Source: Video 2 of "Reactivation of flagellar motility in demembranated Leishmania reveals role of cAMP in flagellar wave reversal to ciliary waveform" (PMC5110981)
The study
The authors treat cultured Leishmania donovani promastigotes (wild-type strain AG83), the flagellated form of the parasite, with 0.1% Triton X-100 for about 30 s to remove the membrane. They then test which added molecules affect beating of the flagellum, filming with fast video microscopy.

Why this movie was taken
It belongs to the basic description of the method and shows the extracted state with no ATP added, for comparison with live cells and with extracted cells given ATP. One panel, differential interference contrast, 40X objective (NA 0.60), room temperature (about 24 °C). There is no fluorescent marker; the grey-green tone carries no information. A promastigote has a cell body and a single flagellum. Captured at 200 frames per second (5 ms per frame), played at 10 frames per second (1/20 of real time). No clock is printed; the file repeats frames, and about 102 distinct ones would be roughly 0.5 s of real time (inferred). Scale bar 10 µm.

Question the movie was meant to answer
What do the cell and its flagellum do after detergent extraction when no ATP has been added?

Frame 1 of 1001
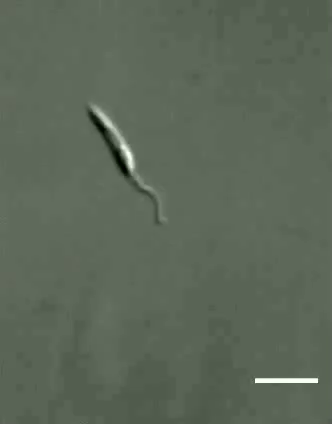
This Leishmania promastigote has been reduced to its cytoskeleton by a brief Triton extraction, leaving the motor machinery open to the bath but without added ATP. In live promastigotes, the flagellum contains a 9+2 axoneme flanked by a paraflagellar rod. Dyneins hydrolyse ATP to slide neighbouring doublet microtubules, and the axoneme's linkages turn that sliding into bends. The bends usually travel from tip to base, so the flagellum pulls the cell along from the front. Without a membrane, the cell should lose its ATP and other small molecules, so the experiment asks whether the remaining structure can beat without added fuel.

The body, about 13 µm long, is still slender and tapered, probably because the cage of microtubules beneath the former membrane resists detergent. The flagellum remains attached at the anterior end, extending roughly 10 µm, so extraction has not severed it. It is not straight: it holds a shallow S-shaped curve with a sharp hook at the tip. Dyneins lacking ATP bind doublets tightly, in rigor, and could have locked in these bends as the fuel ran out. However, a single frame would look the same for a wave caught mid-beat; only later frames can show whether the shape is fixed.

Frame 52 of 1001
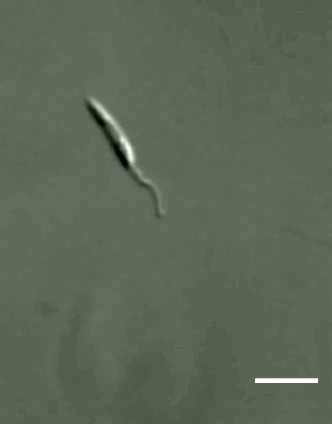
The flagellum does not beat over this interval. The S-curve and hooked tip keep their places along its length, with no clear bend travelling between tip and base. If the real-time estimate holds, only about 25 ms have passed. That is roughly half a beat at the 20 Hz or so reported for live promastigotes, long enough for a travelling bend to shift visibly. This weakens the mid-beat explanation and fits an axoneme held in a fixed shape, probably because dyneins without ATP stay bound to their neighbouring doublets, although rigor itself cannot be seen.

The extracted cell nevertheless shifts by a little over 1 µm, its body and flagellum moving together with about 1° of rotation. It slips mainly sideways for the first 10 ms or so and then moves with the rear end leading, opposite to normal flagellum-first swimming, so the whole path lies about 30° off the cell's long axis. Because no bending accompanies it, the movement is probably passive transport by flow in the bath or movement of the preparation, not propulsion.

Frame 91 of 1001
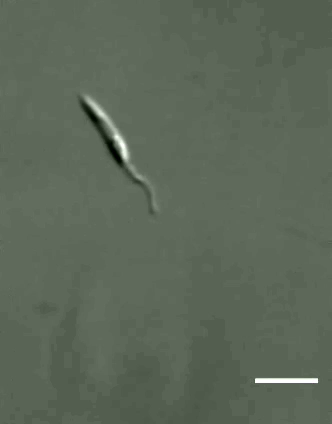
The flagellum stays stalled: its S-curve keeps the same bends at the same distances from the cell body, and no wave passes through it. About 20 ms more have gone by, bringing the estimated total to 45 ms, close to a full beat of a live promastigote. An unchanged sequence of bends throughout this interval makes a wave caught mid-beat still less likely and fits an axoneme whose dyneins are not cycling. The hook at the tip looks slightly softer, which may be a small change in focus rather than bending.

The whole extracted cell drifts another 1.1 µm or so with almost no rotation. The rear end still leads, but the sideways component, again putting the path about 30° off the long axis, is now toward the opposite flank. The cell then slows nearly to rest. Its average speed is roughly 55 µm/s if the time base is right, too far in this time for Brownian motion of a body this size. A slender cell carried obliquely without a beat is probably riding movement of the bath, so displacement here should not be read as motility.

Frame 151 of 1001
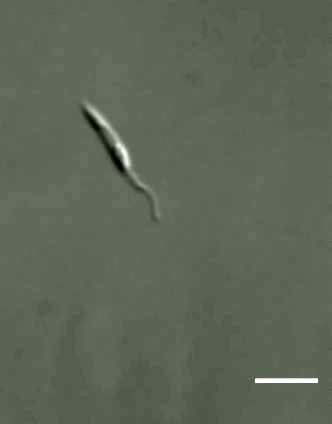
The extracted promastigote reverses its drift while its flagellum remains stalled, which separates displacement from beating more clearly than before. The cell nearly pauses for the first 10 ms or so, then speeds up and travels about 1.3 µm flagellum-first, close to its long axis and with almost no rotation. This is the normal swimming direction, yet no bend passes along the flagellum. At this scale viscosity leaves a cell essentially no coasting, so without a beat the reversal probably follows reversing flow in the bath or movement of the preparation. It also makes the steady current suggested earlier less likely; a back-and-forth disturbance fits better.

The S-curve and tip hook have now held for an estimated 75 ms, about one and a half live beats at 20 Hz, with only slight softening at the tip. A normal-frequency beat would have shown by now, so the axoneme appears inactive, though rigor remains an inference.

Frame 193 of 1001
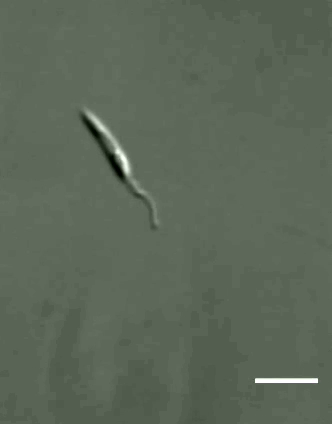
The flagellum still does not beat while the extracted promastigote moves on flagellum-first, another 1.1 µm or so in an estimated 20 ms. The S-curve and hook keep the same spacing from the cell body, now for about 95 ms in total, or nearly two live beats at 20 Hz. This makes a merely slowed beat less likely too, because even a 5 Hz wave would have advanced about half a cycle.

The path is no longer close to the cell's long axis: it runs some 40° off it, with little rotation, and slows in the second half of the interval. A flagellum pulling from the front should move a slender cell mostly lengthwise, with its tip swinging. Moving obliquely as a rigid unit instead suggests that the surrounding fluid carries it, and the shifting speed and direction again fit a disturbance in the bath.

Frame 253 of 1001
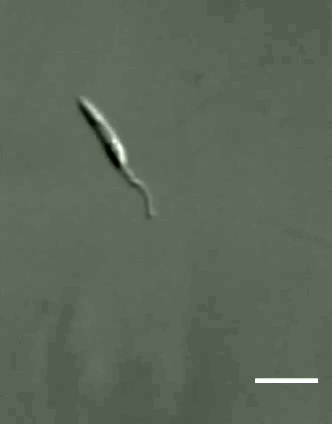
The flagellum still shows no beat as the extracted promastigote reverses again, nearly pausing for about 5 ms and then travelling about 1.8 µm with its rear end leading. The S-curve and tip hook stay at the same positions along the flagellum. The shape has now held for an estimated 125 ms, about two and a half live beats at 20 Hz, so the axoneme appears stalled through this reversal too.

Live Leishmania can reverse their wave to run from base to tip, but that switch would have to show as bends moving along the flagellum, and none do. The cell moves almost as a rigid unit, only slightly oblique to its long axis and with about 1° of rotation. Alternating rear-first, flagellum-first and rear-first again, each over tens of milliseconds, strengthens the case for a back-and-forth disturbance, probably vibration of the bath or preparation. Fluid that moves together with the cell would barely load it, so holding its shape here need not mean that the extracted cytoskeleton is stiff.

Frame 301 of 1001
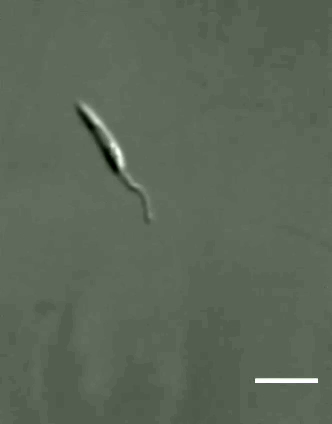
The extracted promastigote turns back to flagellum-first motion without restarting its beat. It stays nearly in place for about 15 ms with a slight sideways drift, then moves about 0.7 µm in the last 10 ms or so, roughly 40° off its long axis and with little rotation. The S-curve and tip hook keep their positions along the flagellum, now for an estimated 150 ms.

This is the third reversal, and the full back-and-forth cycle is settling at very roughly 80 to 90 ms, or 11 to 12 Hz. That is close enough to a plausible flagellar rhythm to ask whether a slow beat drives it, but such a beat would have sent nearly two waves along the axoneme by now, and no travelling bend appears. Rhythmic shaking of the bath or preparation remains the more likely source. The dyneins show no sign of productive cycling, consistent with ATP having been lost through the removed membrane.

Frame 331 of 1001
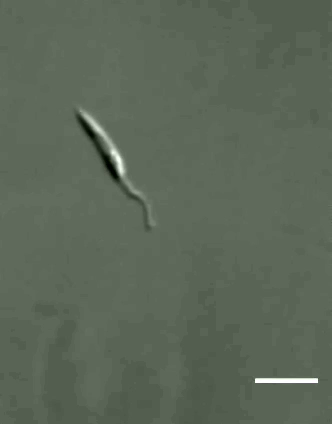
The flagellum stays stalled while the extracted promastigote continues the flagellum-first drift that began just before this interval. It moves about 1 µm in an estimated 15 ms, at a fairly even pace, some 30° off its long axis and with almost no rotation. The S-curve keeps its place relative to the cell body. The hook looks slightly different, but the change is confined to the tip and sends no bend toward the base, so a small tilt or focus change is likelier than dynein-driven bending.

At roughly 70 µm/s, the cell is moving faster than the few tens of µm/s usually reported for live promastigotes, which is hard to explain as swimming without a wave. Carriage by the shaken bath remains the better reading. The shape has now held for about 165 ms, over three live beats at 20 Hz, consistent with an intact axoneme lacking usable ATP.

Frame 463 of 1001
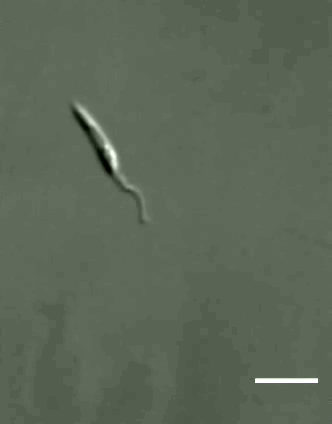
The flagellum remains stalled through a fourth reversal of the extracted promastigote. The cell creeps about 0.5 µm further flagellum-first, pauses, then travels about 2 µm rear-first, close to its long axis and with little rotation, before slowing almost to rest. This turn comes some 85 ms after the previous rear-first turn, matching the earlier cycle estimate and supporting a rhythmic disturbance of the bath or preparation.

The S-curve's crest becomes about 0.2 µm higher relative to the body, with the outer part of the flagellum shifting together and the crest staying at the same distance from the base. That is not a travelling bend, and far too small a change to swim by; a slight roll or tilt of the cell could produce it. The curve has now lasted an estimated 230 ms, over four live beats at 20 Hz. That persistence is informative: a freely sliding, elastic axoneme this long, if straight at rest, should straighten within tens of milliseconds, so something probably holds the bends. Dyneins in rigor are good candidates, although permanent curvature in the axoneme or paraflagellar rod would look the same. Either way, the intact structure shows no sustained beating without added ATP.

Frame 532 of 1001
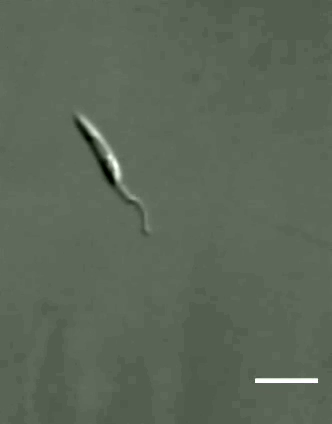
The extracted promastigote makes a fifth reversal while its flagellum stays stalled, travelling about 1.8 µm flagellum-first in an estimated 35 ms. It keeps a fairly even pace at first, then slows over the last 10 ms and drifts sideways; overall the path lies less than 20° off the long axis, with little rotation. This nearly undoes the preceding rear-first travel, and the turn comes almost 90 ms after the last comparable one, as expected if rhythmic shaking of the bath or preparation carries the cell back and forth. A beating flagellum would normally build net progress.

The S-curve and tip hook keep their places along the flagellum, now for about 265 ms, or more than five live beats at 20 Hz. The axoneme therefore shows no sign of productive dynein cycling without added ATP; rigor could explain the held bends but remains unproven.

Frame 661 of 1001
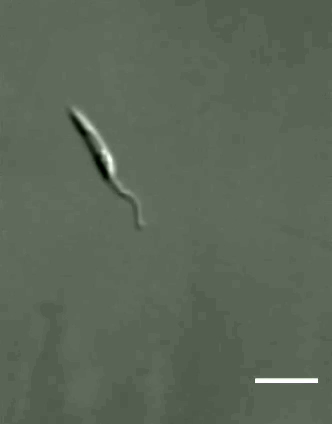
The extracted promastigote turns rear-first for about 50 ms and then begins moving flagellum-first again, with no restart of the beat. It drifts partly sideways at first, travels roughly 1.7 µm rear-first, slows to a near stop, and gives back about 0.5 µm over the last 15 ms or so. About three-quarters of a cycle of displacement passes without a wave. The two turns come about 85 to 90 ms after their earlier counterparts, again pointing to rhythmic movement of the bath or preparation.

The S-curve and hook persist for an estimated 330 ms, more than six live beats at 20 Hz, while body and flagellum move together with little rotation. With membrane-bound ATP supply and cytoplasm probably lost, dyneins may lack the fuel needed to release and cycle. However, detergent damage would also leave an axoneme still: this cell alone cannot separate absence of fuel from broken machinery. Restoring the beat by adding ATP to comparable extracted cells would.

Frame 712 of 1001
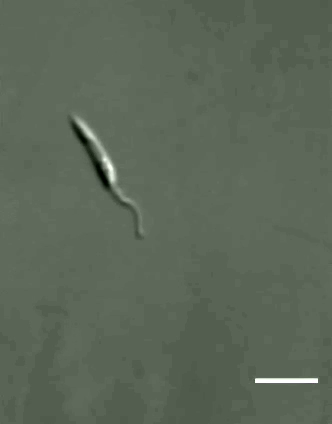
The flagellum stays stalled while the extracted promastigote continues the flagellum-first leg that had just begun, moving about 1.3 µm in an estimated 25 ms. It slows from about 65 to 40 µm/s as its path turns more sideways, averaging roughly 30° off the long axis with almost no rotation. This undoes most of the preceding rear-first travel, as expected if a shaken bath or preparation carries the cell.

The hook at the tip looks a little less pronounced, while the S-curve nearer the body keeps its place. The tip deserves attention because live Leishmania usually start their swimming waves there, so residual dynein activity might show as a new bend leaving it. None does, and similar softening has appeared before, so slight tilt or focus change remains likelier. The shape has now held for about 355 ms, some seven live beats at 20 Hz, with no sign of wave initiation or propagation.

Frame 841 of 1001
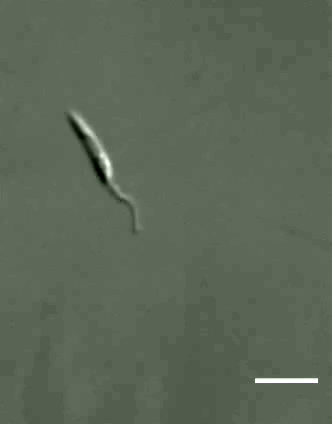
The extracted promastigote makes most of another back-and-forth swing with its flagellum still stalled. It slips mostly sideways for about 10 ms, then moves rear-first and nearly stops, some 1.3 µm from its start. In the last 15 to 20 ms it gives back about 0.5 µm flagellum-first. Both turns again follow their earlier counterparts by roughly 85 to 90 ms, supporting rhythmic shaking of the bath or preparation rather than swimming. The rear-first stroke is shorter than the 2 µm of earlier ones, so the disturbance seems to be weakening.

The S-curve has now held for an estimated 420 ms, and the tip hook remains without sending a bend toward the body, so the softening noted earlier led to no wave. This length of record tests a subtler possibility: in other demembranated flagella, scarce ATP slows the beat to a few hertz rather than abolishing it. Even a 2.5 Hz beat would have completed about one cycle here. Any ATP left from the lysed cytoplasm is therefore probably too dilute to drive beating, unless extraction damaged this axoneme.

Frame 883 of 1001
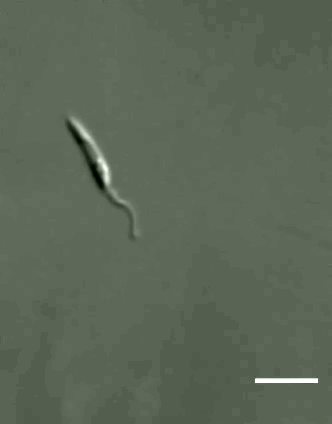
The axoneme still produces no wave as the extracted promastigote continues the flagellum-first leg it had just started. It moves about 0.9 µm in an estimated 20 ms, at around 45 µm/s. The path lies some 55° off the long axis, with little rotation, so the cell now travels more sideways than lengthwise. The same leg about 85 to 90 ms earlier was faster and only about 30° off the axis. The rhythm therefore persists while the stroke weakens and turns, as might happen if a disturbance of the bath or preparation is dying away; a beating flagellum would keep pulling a slender cell mostly lengthwise.

The S-curve and tip hook stay put, now for about 440 ms, or nearly nine live beats at 20 Hz. The repeated swings have neither triggered a beat nor relaxed the curve. In some other flagella, mechanical disturbance can start a quiescent axoneme beating, but that still needs ATP for dynein to cycle. The lack of response here fits missing fuel, though damaged machinery would look the same.

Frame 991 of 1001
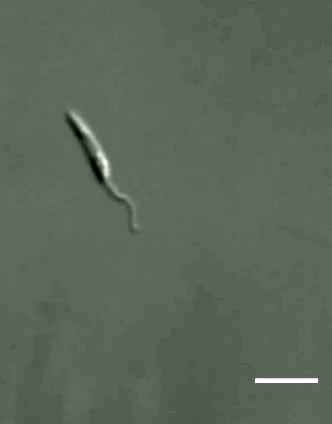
The axoneme stays inactive to the end of the record as the extracted promastigote makes one more passive swing. It drifts sideways by about 0.4 µm for 15 ms or so, then moves about 1 µm obliquely over the next 30 to 35 ms, rear-first and back sideways by similar amounts, and slows nearly to rest. The rear-first stroke starts almost 90 ms after its earlier counterpart, again fitting rhythmic shaking of the bath or preparation.

The S-curve has lasted an estimated 495 ms, nearly ten live beats at 20 Hz, without a travelling bend. It deepens by about 0.2 µm near 470 ms and partly returns, with the outer part of the flagellum shifting together and the crest staying at the same distance from the base. Tilt, roll or slight passive flexing could explain that and the hook, which looks sharp again. In this cell, extraction leaves body and flagellum joined and the bends preserved, but no beat without added ATP. Fuel loss with dyneins in rigor is a likely cause, but only restoring the beat with ATP in comparable cells would show that the motor machinery survives.

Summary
A live promastigote's flagellum bends because axonemal dyneins use ATP to slide neighbouring doublet microtubules; bends usually run from tip to base, pulling the cell flagellum-first. Here, detergent should have let ATP and other small molecules escape, leaving the cytoskeleton without added fuel. From 0 to about 495 ms (estimated), body and flagellum stayed joined. The flagellum kept a shallow S-curve and tip hook. The S-curve flattened slightly over the first 100 ms and then slowly deepened, by about 0.6 µm at most, but its crest stayed at the same distance from the body and no bend travelled. That span covers nearly ten live beats at 20 Hz. Dyneins in rigor could hold the curve, though this is an inference.

The cell moved as an almost rigid unit, alternating rear-first and flagellum-first strokes with a steady cycle of about 88 ms. The lengthwise strokes shrank from about 2 to 1 µm while the sideways part grew. It ended some 3.9 µm away, mostly sideways, turned about 3°. Out-of-focus features elsewhere in the field shifted sideways with it. Without a wave, this is probably carriage by a shaken bath or preparation plus slow drift, not swimming.

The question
After extraction without added ATP, this cell kept its slender body and attached flagellum, and the flagellum did not beat. Frames 1, 193, 331, 712 and 991 show the same sequence of bends at the same distances from the body. The cell's displacement is not motility, because it reverses direction repeatedly without a wave; in the companion movie of many extracted cells without ATP, the cells followed also drift and swing together.

The movie answers the descriptive question clearly for one cell over about half a second. It cannot answer the cause alone: missing ATP, lost regulatory molecules or damaged motors would look alike, and rarer beats could be missed. The companion movies narrow this. An extracted cell given ATP sends large bends from its tip at about 18 Hz, close to the 20 to 22 Hz of the live cell filmed at the same frame rate. So the preparation can leave working motors, and missing ATP is the likeliest reason for stillness here, though this particular cell was not tested.

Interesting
The S-curve persists rather than straightening. Rigor dyneins could hold it, or the axoneme or paraflagellar rod could be permanently curved. In ATP-depleted sperm axonemes, dyneins are bound in straight and passively bent regions alike (PMC6249098), so rigor might preserve a bend without having made it. Some paralysed Leishmania mutants curl their flagella without beating (PMC7595685), so curvature alone is no sign of a halted wave. I am confident of the curve, unsure of the cause. Low ATP with vanadate, which releases dynein without cycling, should relax a rigor curve; paraflagellar rod mutants would test the rod.

The S-curve is shallowest near 100 to 130 ms and deepest near 470 ms, its outer part shifting together and out of step with the 88 ms strokes. A slow roll or tilt of the cell is the likeliest reason; passive flexing or weak residual sliding are alternatives. Confidence is fair in the change, low in the cause. The hook varies too, but from one moment to the next and with no relation to the strokes, so little can be read from it. Multi-plane imaging, with and without a dynein inhibitor, would distinguish these.

The body keeps strong relief, with a thicker region toward the flagellum. This could be nucleus and other resistant structures within the microtubule cage, or incomplete extraction, which could leave ATP behind. I am confident of the relief, unsure of its source. DNA and membrane dyes, a luciferase ATP assay and electron microscopy would test it.

